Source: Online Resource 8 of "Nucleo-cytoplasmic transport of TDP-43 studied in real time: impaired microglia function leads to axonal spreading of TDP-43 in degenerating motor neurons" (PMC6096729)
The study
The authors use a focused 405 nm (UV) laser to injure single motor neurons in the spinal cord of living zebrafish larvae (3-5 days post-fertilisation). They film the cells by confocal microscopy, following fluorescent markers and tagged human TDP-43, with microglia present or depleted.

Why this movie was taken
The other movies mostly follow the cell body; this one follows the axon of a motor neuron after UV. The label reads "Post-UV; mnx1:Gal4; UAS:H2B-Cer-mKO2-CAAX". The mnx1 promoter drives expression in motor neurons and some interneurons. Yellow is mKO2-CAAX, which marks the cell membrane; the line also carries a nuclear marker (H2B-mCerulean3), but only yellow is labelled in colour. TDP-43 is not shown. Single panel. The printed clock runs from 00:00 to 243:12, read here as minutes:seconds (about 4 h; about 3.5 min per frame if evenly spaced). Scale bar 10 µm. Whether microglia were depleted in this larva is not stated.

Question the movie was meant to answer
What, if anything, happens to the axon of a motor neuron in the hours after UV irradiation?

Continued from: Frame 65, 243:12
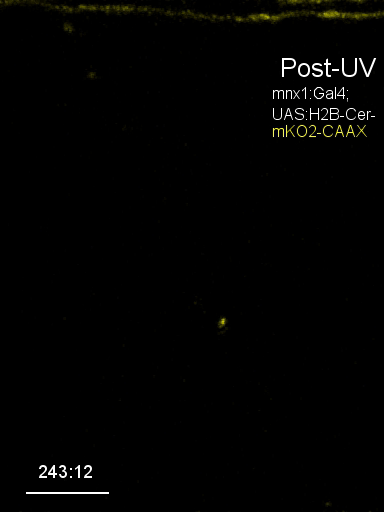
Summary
A motor axon depends on its cord-side connection for supplies and on its cytoskeleton for its shape. mKO2-CAAX in the membrane shows this axon as one continuous process at 00:00. By 15:12 it beads, first near the cord, probably as microtubule and cortical support fails. The proximal part pinches into rounded pieces by 45:36 and appears severed at 49:24. Meanwhile the shaft farther out thins to little more than half its width by about 34 minutes and then refills almost completely by 53:12. The proximal debris largely fades by 83:36, while the cut-off shaft keeps a rounded, probably resealed end.

For more than two hours this shaft stays joined. It retracts slightly, and its beading becomes lasting, spreading toward the bend by 121:36 and probably beyond it by 159:36. Between about 106 and 182 minutes it loses more than half of its detectable membrane signal at nearly constant length, while the cord neurites change far less. At 186:12 it briefly refills as a gap opens near the former kink and a distant thick segment pinches, and by 201:24 only isolated bodies remain. These move, vanish in steps and fade, leaving a single compact remnant and faint traces at 243:12; that remnant fades too by 250:48, and only specks and traces are left when the clock stops at 266:00. Phagocytes probably contribute, but none is labelled. The neighbouring cord neurites persist throughout.

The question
The axon degenerates and is almost entirely lost within about four hours of filming. It is intact at 00:00, proximally beaded and breaking up at 45:36, a cut-off shaft at 83:36, heavily beaded at 144:24, fragmenting at 186:12–201:24, and nearly gone at 243:12.

The movie answers clearly what happens to this axon, but only partly why. The persisting cord neurites argue against bleaching or defocus. However, there is one axon, no unirradiated motor axon, no visible soma and an unknown delay after UV. It therefore cannot show whether soma injury or direct light damage started the process, when the cell body died, or whether microglia took part.

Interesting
1. The cut-off shaft breaks up abruptly about 2.3 h after apparent severing. This resembles the lag and collapse of Wallerian degeneration: in cut zebrafish lateral line axons the lag is about 3 h, similar to spinal motor axons, and a stretch can fragment almost at once (PMC3780720). There the collapse needs Sarm1 and coincides with a late calcium rise (PMC6992705); here the timing is clear but the mechanism is a guess. The brief refilling at 186:12 could be swelling as ions enter. Test with sarm1 mutants, axonal GCaMP, and laser cutting without soma irradiation.

2. The shaft's early thinning reverses before later beading persists, so the axon may pass through a rescuable stage before commitment. The recovery begins before the apparent severing, so the cut did not cause it. I am fairly sure of the reversal, though saturation hides the full change in calibre and focus affects faint necks. Test by imaging microtubules and calcium, and by adding NAD+ precursors or calpain inhibitors at set times.

3. Debris disappears unevenly, sometimes a whole fragment within one frame interval, and one body moves several micrometres toward the cord and then, if it is the same body, away from it. Phagocytes may carry it; along the peripheral axon these could be macrophages or neural crest-derived cells rather than microglia. In cut lateral line axons, losing leukocytes prolongs clearance (PMC3780720). Confidence is moderate for active transport and low for cell type. Test with labelled phagocytes, selective depletion and a pH-sensitive membrane reporter.

